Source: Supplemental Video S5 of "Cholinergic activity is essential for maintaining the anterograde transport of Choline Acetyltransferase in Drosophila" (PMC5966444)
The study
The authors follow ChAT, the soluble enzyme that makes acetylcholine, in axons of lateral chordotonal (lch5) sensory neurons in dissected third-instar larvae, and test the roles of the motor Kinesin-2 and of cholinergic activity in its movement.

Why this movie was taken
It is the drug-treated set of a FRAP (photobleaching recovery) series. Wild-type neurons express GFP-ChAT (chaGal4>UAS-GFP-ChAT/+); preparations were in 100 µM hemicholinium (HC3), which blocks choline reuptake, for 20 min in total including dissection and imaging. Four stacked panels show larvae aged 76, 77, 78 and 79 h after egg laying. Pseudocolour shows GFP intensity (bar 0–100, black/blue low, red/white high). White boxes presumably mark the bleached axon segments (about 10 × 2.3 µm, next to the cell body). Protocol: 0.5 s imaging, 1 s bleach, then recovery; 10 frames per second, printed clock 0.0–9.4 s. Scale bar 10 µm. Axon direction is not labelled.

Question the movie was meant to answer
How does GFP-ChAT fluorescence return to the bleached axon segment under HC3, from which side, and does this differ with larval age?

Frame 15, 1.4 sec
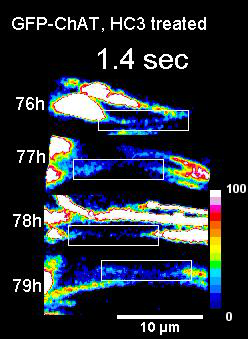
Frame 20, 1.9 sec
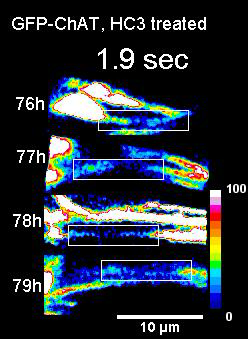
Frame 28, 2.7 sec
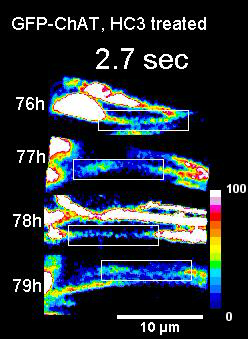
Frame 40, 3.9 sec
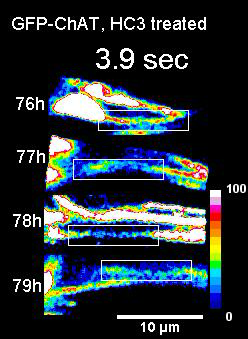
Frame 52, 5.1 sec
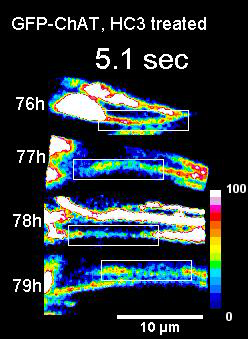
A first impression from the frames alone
GFP-ChAT builds a local maximum brighter than both visible supplies. Seen: after about 1.4 s a pool grows about 1.5-2 µm inside the cell-body end. Late in the movie it is among the highest unsaturated levels in this panel. The stretch between it and the cell body stays very dim and, by eye, its haze thins as the pool grows. The axon just beyond the far end starts bright and fades to a moderate level. Established: passive diffusion along one uniform tube cannot build a maximum above both of its supplies. Inference: enzyme arrives by a route out of the focal plane or through the thin strand joining from below, or it is retained locally by binding, or a directed flow stalls there. Before the bleach the axon also began abruptly at this place, so a change of focal plane is the simplest explanation, but the pool occupies only part of an axon that was broad and saturated along most of the box.

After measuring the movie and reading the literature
Bright recovery spot was probably there before bleaching
After bleaching, the enzyme signal returns brightest at one spot near the cell-body end of the axon; a published still picture that looks like the same axon already shows a bright patch there, so the spot is most likely the resting pattern coming back, not a new build-up.

Two things come first. The decisive test, recovered over pre-bleach intensity, cannot be run on this movie, because the whole axis in the box is clipped before the bleach. And two controls I hoped to use failed: the bungarotoxin 78 h hump is not above its proximal side after recovery (8 of 20 frames), and the estimate of the clipped peak scatters too widely at the pool (0.17-0.77 over its three bins and 16 variants).

What is seen, in one axon of the HC3 79 h panel: a patch just inside the cell-body end climbs from 2 to 68 in nine seconds and stays above the axon beyond the far end from frame 51, in 30 of the last 30 frames, while that far end sinks from 60 just after the bleach to 46. The visible gap towards the cell body stays near 5. The haze there does not thin with time; it drops once, at the bleach. The patch is not clearly above the thin strand (68 against 64), and the cell body remains saturated. None of the 12 panels in three other movies shows a clean repeat once supplies outside the box are counted.

The reader's puzzle is that diffusion in a uniform tube cannot make such a maximum. That is true of concentration, but the movie shows intensity. The best clue is in the paper. Figure 4A shows an HC3 79 h field on an unsaturated scale that looks like this one: the strand from lower left, the abrupt start of the upper axon, a second patch below. Its brightest patch lies near the start of the upper axon. I infer, by eye, that it is the same axon at rest. If so, the pool is a standing feature that refills, not something built during recovery. Figure 3C, from untreated larvae, shows proximal axons with club-shaped swellings, one with a dim gap to the cell body, in both ChAT and motor channels. Similar half-times at pool, inner edge and mid box (2.7, 2.6, 2.8 s) give no sign of slow trapping.

The cause of the standing patch is untested. More axon in the focal plane is the simplest idea, since the axon already appeared abruptly there before the bleach. A lasting retention site would look the same, and raised FRET signal at some untreated swellings keeps it possible.

The paper shows the resting patch without comment and, in the text, reports refill from both sides; its S5A kymographs could not be opened. Geometry effects and division by pre-bleach images are standard in this field. I put restoration of the resting pattern at about 80%. Raw unclipped data with a volume marker would settle it.

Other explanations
Rival 1, local binding or retention that builds a real concentration maximum: about 10%. For: Fig. 3C marks raised ChAT-motor FRET signal at proximal swellings at 78 h, untreated (raw channel, so it also scales with amount); the pool is still rising at 3.0 units/s at the end. Against: the pool recovers no slower than its surroundings; the patch seems to predate the bleach; the paper reports less ChAT-motor FRET under HC3 at 79 h. A standing retention site would also predate the bleach, so it is not excluded.
Rival 2, feed from the thin lower strand: about 5%. For: bright and adjacent. Against: it runs on as a separate line under the pool, and beside the box it was itself bleached (68 to 38) and was refilling (56) while the pool filled, so no donor loss is seen. Not tested by bleaching it.
Rival 3, anterograde flow stalling at the pool: about 3%. Against: inner edge and pool rise together (17.3 and 16.4 at 1-2 s); no front arrives.
Rival 4, drift or refocusing during the movie: about 2%. Against: drift 0.25 px or less, steady reference.

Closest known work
PMC5966444 (source; opened in full) is nearest: same preparation, resting patch visible in Fig. 4A, bidirectional refill reported. Left over: only the remark that the refilled profile peaks at that patch in 1 axon.
PMC12709255 (opened, passages): simulated FRAP in synaptic boutons; geometry and inflow from the axon strongly shape recovery. Same principle; differs in being boutons, not a shaft.
PMC5910415, PyFRAP (opened, passages): divides by pre-bleach images and models real bleach profiles that spread outside the region. Same caveats; a method paper.
Searches gave no report of such a ChAT pool. The source's ref. 22 was not found and not read.

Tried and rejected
Direct recovered/pre-bleach ratio: unusable, axis clipped. Raw flank ratios: upper 0.17-0.23 in the box, few pixels at the pool; lower 0.48-0.50 proximal vs 0.34-0.38 mid, mixed with the strand. Censored fit: first run suggested 0.44-0.45 at the pool and a U shape, but it did not survive 16 variants at the pool; withdrawn as evidence. BTX 78 h as proof that passive refill makes a hump above both sides: failed the per-frame test; withdrawn. Repeats in WT 79 h and KLP64D 79 h: withdrawn once supplies outside the box were counted. Moving front: none seen reaching the pool.

